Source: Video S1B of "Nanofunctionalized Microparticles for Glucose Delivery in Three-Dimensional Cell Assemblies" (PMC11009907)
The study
The authors mix human mesenchymal stem cells (hMSCs) with PLGA microparticles (average diameter 50 µm), bare or coated with mesoporous silica nanoparticles (MSNs) that can carry glucose, and test how these affect 3D cell cultures.

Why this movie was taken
It is one of three matching time lapses comparing cells alone, cells with bare PLGA microparticles (this one) and cells with MSN-coated microparticles. About 5000 cells per well were seeded onto settled microparticles in round-bottom polycarbonate microwells (about 550 µm outer diameter) with a non-adhesive coating. Single-panel live fluorescence microscopy shows several microwells. Green is CellTracker Green CMFDA (cell cytoplasm). Red is used for labelled MSNs only in the third movie; no red marker is described here, so any reddish tint is unexplained. Images were taken every 30 min for 48 h; elapsed time is printed. No scale bar.

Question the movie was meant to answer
How do cells seeded with bare microparticles arrange themselves over time, and how do the size and shape of each cell group change, if at all?

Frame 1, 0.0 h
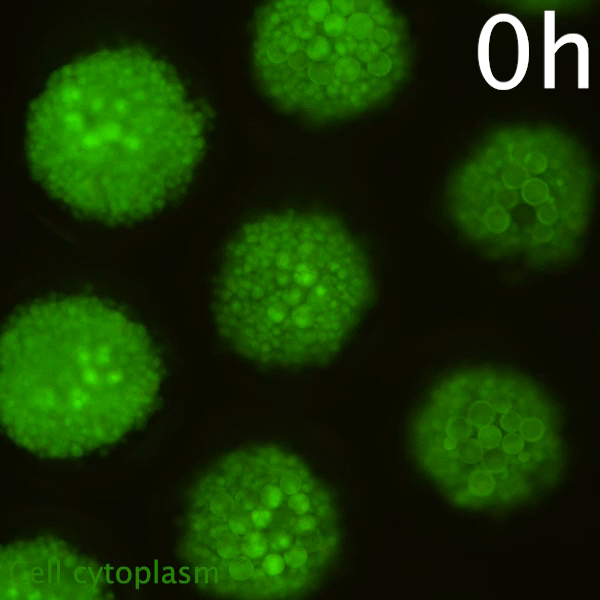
Human mesenchymal stem cells have been dropped onto PLGA microparticles in non-adhesive microwells, so their only footholds are one another and the particles. In other MSC cultures, suspended cells first touch through cadherins and bind matrix or adsorbed protein through integrins; actomyosin tension then draws the loose pile into a compact spheroid. The particles could act as adhesive scaffold or as inert filler, and the movie tests whether the cells can gather and tighten around them. CellTracker Green is trapped inside cells after esterases cleave it, so it reports where living cytoplasm is, although it does not read out adhesion or tension.

At 0 h the cells are sedimented but not yet organised as a tissue. They are still small, round and individually distinct, most clearly at the grainy edges of the groups, and each group is a broad disc probably shaped by its well floor. The larger, smooth spheres among them fit the roughly 50 µm particles; their bright rims or interiors probably come from neighbouring cells' light or some dye on the polymer, rather than from cells inside. The mix varies: cells blanket the two left-hand groups, whereas particles lie exposed in the two dimmer right-hand ones. The upper of these also has a dark spot about the size of a particle, either an unlit particle or a cell-poor gap.

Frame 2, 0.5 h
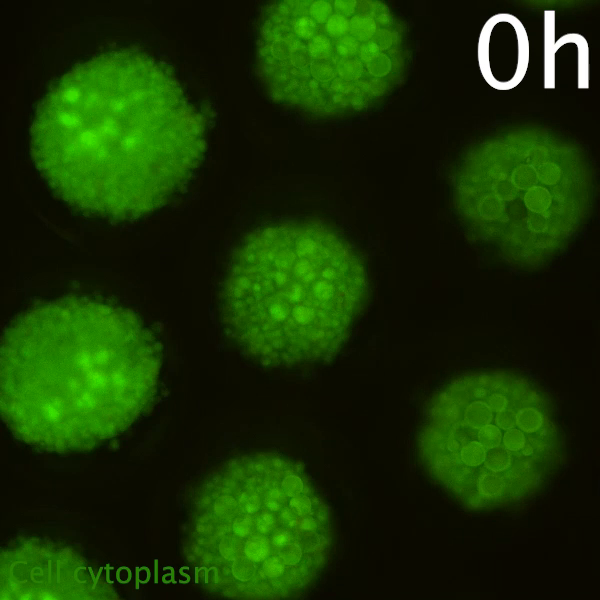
The cells have begun to pull together within half an hour, carrying the particles with them. The central group has lost nearly a tenth of its width and about a sixth of its projected area, and the others lose 6–12% of theirs, while a few round cells remain just outside the two left-hand groups, as if the cohesive mass were withdrawing from cells not yet attached. First cadherin contacts can form within minutes in other cells, so early adhesion plus cortical actomyosin tension is the probable cause. Loose cells sliding down the curved floor could also contribute, and one interval cannot separate the two.

The particles move inward with the cells rather than standing as a fixed scaffold: in the two dimmer groups they shift a little and a few appear or drop from view, but most keep their neighbours. The dark spot in the upper one keeps roughly a particle's size. Whether cells grip the polymer through integrins or merely push the particles as they pack is not resolved. Most cells still look round and separate, so this is early packing rather than a finished spheroid.

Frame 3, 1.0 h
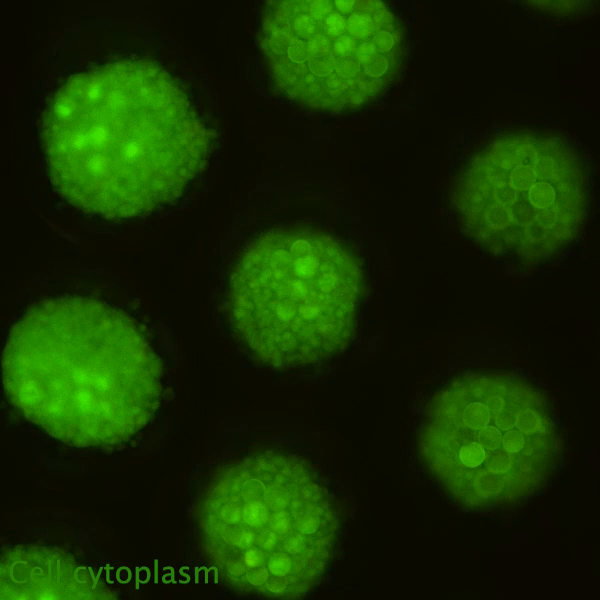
The cells keep compacting with their particles, and the pull is now shared widely: every group loses roughly 7–11% of its projected area in this half hour. The central group has slowed from its fast start, the two left-hand groups speed up slightly, and the upper dim group shortens by nearly a tenth. Such similar rates fit adhesion and cortical tension building in all wells together, although settling on the well floor still contributes. Cells at the right edge of the upper-left group now form a blunt bulge, probably because they lag behind the cohesive mass, and the upper dim group is notched at its lower margin.

More particles come into view in the central and bottom groups, so cell contacts there remain loose enough to let the pile shift. In the dim groups nearly all particles keep their neighbours. The dark spot in the upper one is now round, rimmed and particle-sized, so it is probably an unlit particle rather than a gap between cells. Visible cells remain mostly rounded, without clear spreading over the polymer.

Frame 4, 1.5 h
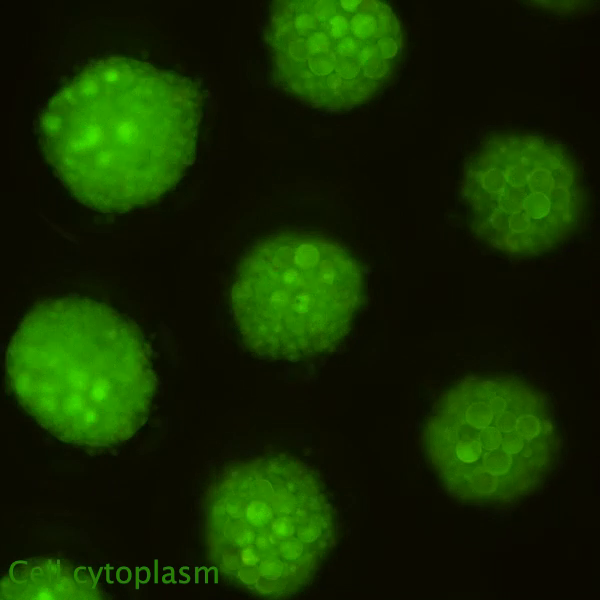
The cells are still tightening all their groups at a similar pace, each losing about 7–10% of its projected area. The upper dim group narrows by nearly a tenth as its lower notch fills in, and the central group shortens by a similar fraction. That groups with many exposed particles and groups blanketed by cells shrink alike argues against a strong early effect of the local ratio of cells to particles; contacts and actomyosin tension are probably building in each well on much the same schedule.

In the upper-left group, the blunt bulge now lies about 30° counterclockwise and some bright spots shift the same way. The cells therefore probably turn partly as a linked mass, although local reshaping could also move the bulge; lagging cells alone no longer explain it. Individual cells are harder to distinguish there and in the central group, consistent with broader contacts, though focus may contribute. Fewer particles are exposed in the central group, through burial or rotation. Particles in the upper dim group change places relative to one another, so packing there is still loose, whereas those in the lower dim group hold their arrangement.

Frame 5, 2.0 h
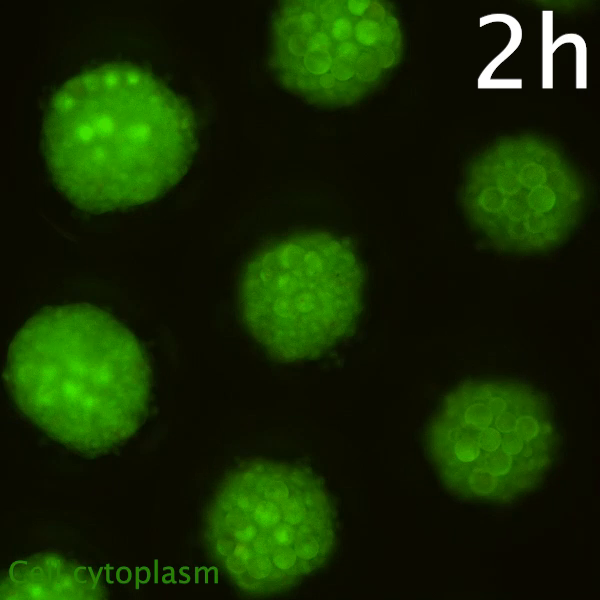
The cells now behave more like linked masses that can turn as units, while inward contraction eases slightly, to about 4–8% of projected area per group in half an hour. In the upper-left group, the bright spots near the margin move about 20–25° clockwise and keep their spacing; the blunt bulge shifts the same way and flattens. This supports mechanical coupling between cells, but it reverses the earlier counterclockwise turn, so the group is probably rocking under uneven tension, or from slight sliding on the non-adhesive floor, rather than rotating steadily.

In the upper dim group, the particles turn about 30° the other way and largely keep their neighbours, though some at the right drop from view. The cells there probably now hold these particles, by adhesion or simple caging. In the lower dim group the particles keep the arrangement they have had for an hour while the group tightens around them by about 7% in area.

The central group narrows by nearly a tenth but lengthens slightly, so it mostly changes shape, and its large exposed particle disappears from view as others emerge, suggesting rolling or burial. Cells at its margin remain rounded, so spheroids are incomplete.

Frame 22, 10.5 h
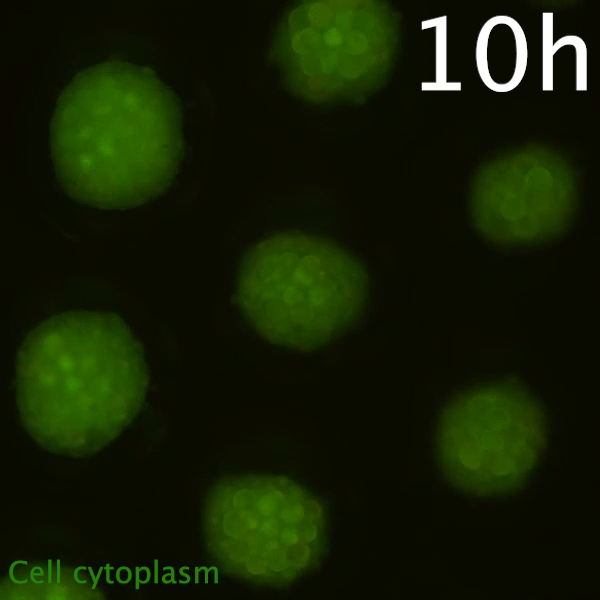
By about 10 h the cells have become cohesive, smoother-edged microtissues with particles inside. Over eight hours most groups lose about 10–20% of their projected area, the two dim ones the most at a fifth, so early packing has given way to slow tightening. The central group changes least and its oval now lies sideways, through turning or reshaping. Round cells at the margins no longer stand out, consistent with flattening against neighbours under shared cortical tension, though blur contributes in the dim groups.

In those two groups fewer particles are distinct, probably because cells drew over them or the aggregate rounded upward; the bottom group still exposes many. The matching cells-alone movie slows at the same stage, so packed particles are not needed to explain the slowing. In the upper dim group, a bright-rimmed particle and its neighbours travel about 140° counterclockwise between 8.5 and 10 h, so "rocking" is too limited: some groups can turn much further.

CellTracker dims everywhere, by about 30–45%. Bleaching or loss of dye fits this general fall better than death, and the cells without particles dim too, but viability is untested.

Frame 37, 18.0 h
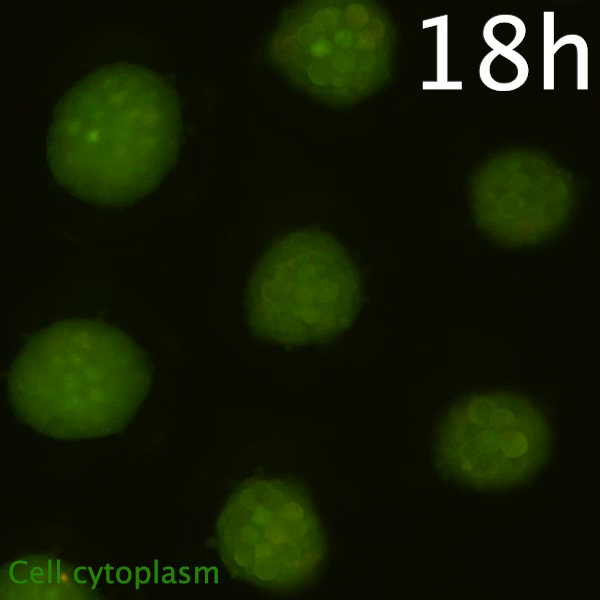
The cells keep tightening their microtissues slowly and unevenly, while reshaping and probably turning them. The central group loses about an eighth of its width and is now nearly round; the lower dim group shortens by a similar fraction and widens slightly. The lower-left and bottom groups lose about a tenth of their projected area, and the upper-left group barely shrinks. Continued actomyosin tension would explain the tightening; what sets the differences between wells is not shown, and cells without particles in the matching movie also tighten slowly and unequally. The lower-left group's long axis goes from roughly upright to sideways, through rotation or unequal contraction.

The cells have not permanently sealed in the particles: several are distinct again in the lower dim group, while the upper one's prominent particle is no longer obvious. My earlier suggestion that cells had drawn over them is therefore weakened; tilting or rolling fits better, although focus contributes. The top group now has a blunt shoulder, so rounding is not uniform. Small bodies on the central and bottom margins may be loosely held cells or shed fragments. CellTracker fades further, still without identifying cell death.

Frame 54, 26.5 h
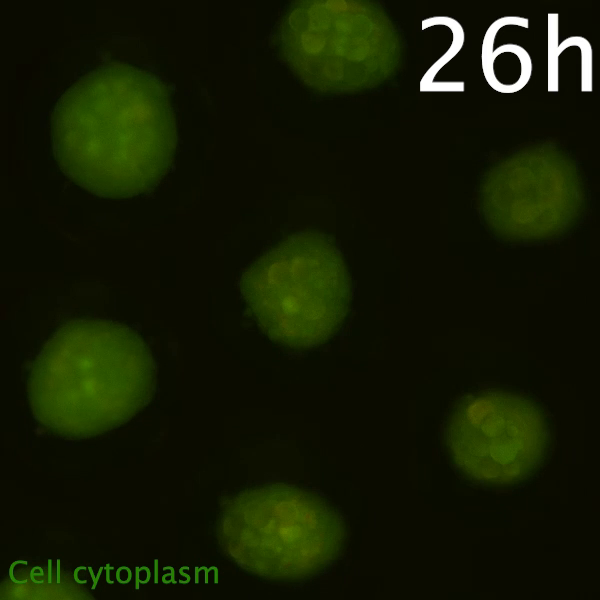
The cells now hold their particles tightly enough for a whole microtissue to turn as one body, while contraction is slow and unequal. In the central group, the blunt corner and several particles swing about 25–30° counterclockwise in the last half hour, after a smaller turn in the half hour before and little turning from 24 to 25.5 h, and its size barely changes during the swing. A corner and particles moving together argue for rotation over local reshaping. The turns come in bursts at different times in different wells, so a plate-wide jolt is unlikely; cells probably build uneven traction, then slip on the non-adhesive floor.

The upper-left, lower-left, central and lower dim groups each lose about a tenth of their projected area since 18 h, consistent with continued cortical tension, and the upper-left and lower dim ones also become rounder. The upper dim group keeps its size. The bottom group becomes a sideways oval with little loss of area, through tumbling or reshaping. Because tumbling changes the outline, the central group's narrowing by 18 h may not have been contraction alone.

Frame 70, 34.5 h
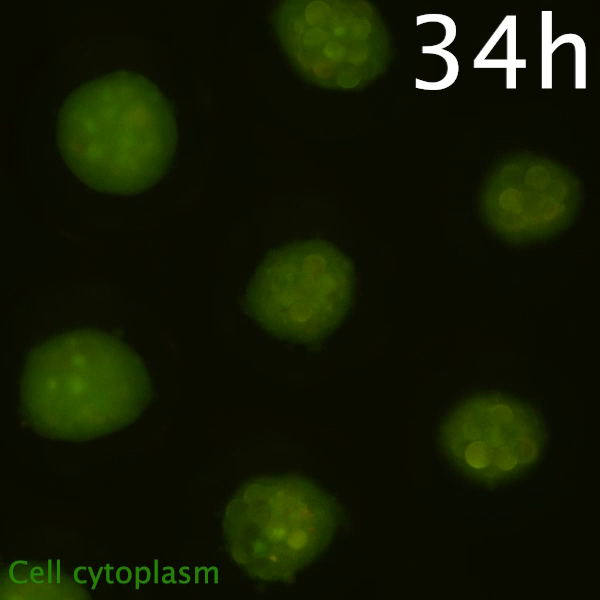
The cells still tighten some microtissues while turning and reshaping others. The upper-left and central groups and the upper dim group, which had held its size before, each lose about a tenth of their projected area, consistent with residual cortical tension; the central one mainly shortens, so tilting could contribute there. The lower-left, lower dim and bottom groups change proportions with little loss of area.

In the lower dim group, a bright particle swings from lower right through the bottom to lower left over the last two hours, roughly 75° clockwise. Neighbouring particles and the outline turn with it, so the cells probably carry the particles as one coupled body. This turn is fairly steady, about 20° per half hour, so my "bursts" description does not cover every group, but it follows about two hours in which the same group swung back and forth by 25–40° at a time. Shifting traction imbalance is a plausible driver, although passive rolling is not excluded.

Particles become distinct again in the upper dim group, through tilt or focus, and the bottom group's margin is bumpy, so the cells have not built a uniformly smooth outer layer.

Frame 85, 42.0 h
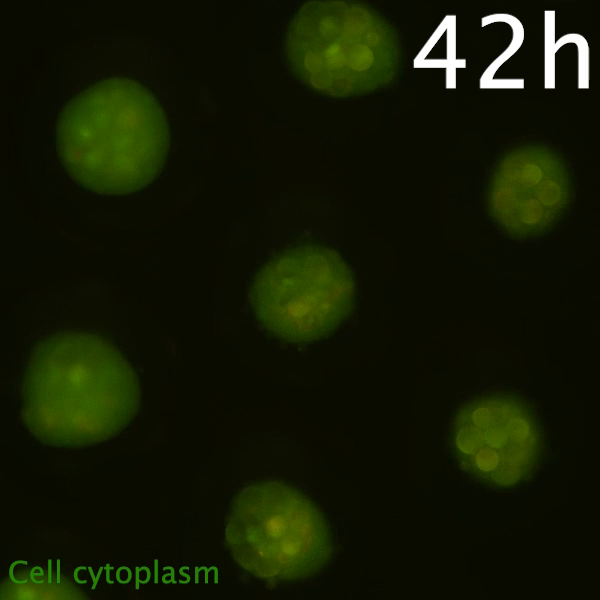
The cells are still contracting their microtissues. The upper-left, bottom and lower dim groups each lose about a tenth of their projected area, the upper dim group about an eighth, and the lower-left and central ones about a twentieth. The upper dim group looks much narrower mostly because its oval has turned upright, but both its axes also shorten by 5–8%, so residual actomyosin tension probably continues. The upper-left and lower-left groups are now nearly round, while particles remain distinct in the others, especially the dim ones.

The cells also carry their particles as coupled bodies. In the upper dim group, several particles and the oval outline turn about 50° clockwise together between 38.5 and 40 h, pause for an hour, then turn another 50° between 41 and 42 h. The lower dim group rocks back about 50° counterclockwise by 37.5 h and then turns some 95° clockwise, so its earlier steady rotation was not continuous. The better-covered left-hand groups largely hold orientation; their greater cell cover or mass might resist turning, although a local disturbance of the dim wells is possible.

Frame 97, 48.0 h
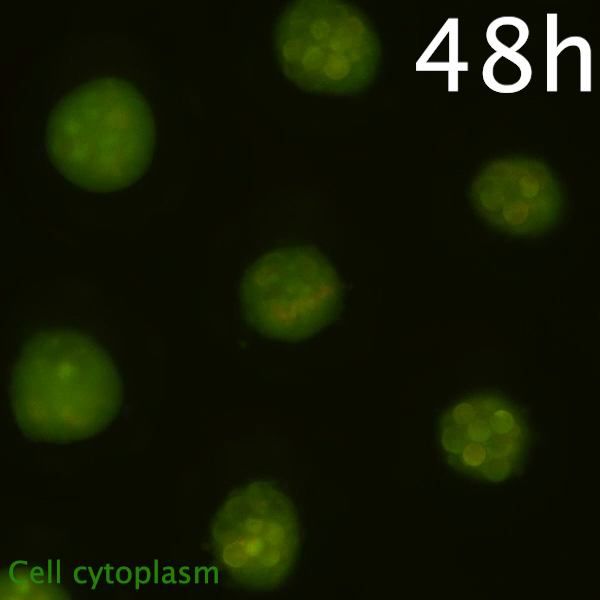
The cells end the two days as compact microtissues that still tighten slightly around their particles and turn independently. The two well-covered left-hand groups lose about 6% of their projected area, the central one about 3% and the two dim ones only 1–2%, so contraction has nearly stopped in the dim wells. Cells without particles also slow to a near halt by now in the matching movie, so resistance from packed particles is not needed to explain it. The bottom group narrows by about an eighth while lengthening slightly; its oval has turned upright, which points mainly to tumbling or reshaping, although it also loses nearly a tenth of its area.

In the upper dim group, the particles move clockwise together by about 60° between 42 and 45 h, and the oval turns from upright to sideways; then it nearly stops. The bottom group's outline and particles instead swing about 35° clockwise between 46 and 47.5 h. The lower dim group rocks by about 20° and returns to its orientation, so a disturbance confined to the dim wells now looks less likely than separate traction imbalances, with passive rolling still possible.

Both left-hand groups stay smooth and keep their orientation, whereas the particle-rich ones remain bumpy with particles distinct. The cells therefore incorporate bare particles into cohesive tissue without evenly covering them.

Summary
The stem cells, denied a surface to grip, pull on one another and carry the particles with them, turning a loose pile into a compact microtissue. At 0 h most cells are round and separate. By 1.5 h every measurable group has lost between a fifth and nearly a third of its projected area, probably through early adhesion and actomyosin tension, with sliding or upward rounding contributing. Particles largely keep their neighbours in the dim groups at first, the upper one rearranges by 1.5 h, and from about 2 h some turn together with the group, so the cells probably hold or cage them. By 10.5 h margins are smoother and separate round cells hard to find. Tightening then continues slowly, and by 48 h the groups wholly in view are about 61–64% of their starting diameter; the two dim ones nearly stop after 42 h. Meanwhile microtissues turn, tumble and reshape at different times. CellTracker fades mostly in the first 18 h and then holds roughly steady, which fits early dye loss or bleaching, later offset by compaction; human MSCs elsewhere also lose this dye (69% in seven days, PMC6593614). It does not test viability. Adhesion molecules and tension were not imaged, so the mechanism remains inferred; in one other study, cultured MSC spheroids had more cadherin contact but relaxed cytoskeletal tension (PMC5431137).

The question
The movie answers this well for size and shape. Cells gather with bare particles into one cohesive, rounded microtissue per visible well. The 0 and 1.5 h frames show the fastest shrinkage, 10.5 h the smoother outlines, and 34.5 and 48 h continued slow tightening. Final shape varies: the two left-hand groups are smooth and nearly round, whereas particle-rich groups, especially the bottom one, remain bumpy or oval. The matching movies give the comparison: cells alone reach about 60–68% of their starting diameter and cells with coated particles about 59–65%, along similar time courses, so bare particles neither block nor clearly speed compaction. MSCs with titanium or hydroxyapatite particles likewise form within a day and then compact (PMC12522083). Projected outlines cannot separate loss of volume from a disc growing taller, and some other cell types stay disc-shaped at 24 h (PMC6361217). Where particles sit in depth is also unclear, and there is no scale bar.

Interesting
Microtissues turn independently: the upper dim one swings about 140° between 8.5 and 10 h, and both dim ones turn repeatedly between 30 and 45 h. In the cells-alone movie a bright spot circles one group by about 135° in the first two hours, so particles are probably not required. Unequal cell traction could drive this, though passive rolling is possible. I am confident of the turning, not its cause. Myosin inhibition with blebbistatin, compared with cell-free particle clusters, would test it.

Well-covered, particle-rich and particle-free groups all lose a similar fraction of diameter, roughly 35–40%. This argues against my earlier idea that packed particles or the cell-to-particle ratio set each group's limit; cells may contract to a similar degree regardless. Confidence is moderate, with few wells and unknown heights. Counting cells and particles in three-dimensional images across seeding ratios would test it.

A second, unassigned signal grows slowly rather than merely showing through as CellTracker fades. It is strongest late, on some particles and as a band in the central group at 48 h. Cells without particles show the same slow rise, and one of their groups has a similar band, so the polymer cannot be its only source; cell autofluorescence, stressed or dead cells in a dense core, or spread of the tracker's light are candidates, with dye or autofluorescence on the particles added here. I am sure of the rise, not its cause. Unstained controls, spectral imaging and a viability stain would distinguish these.

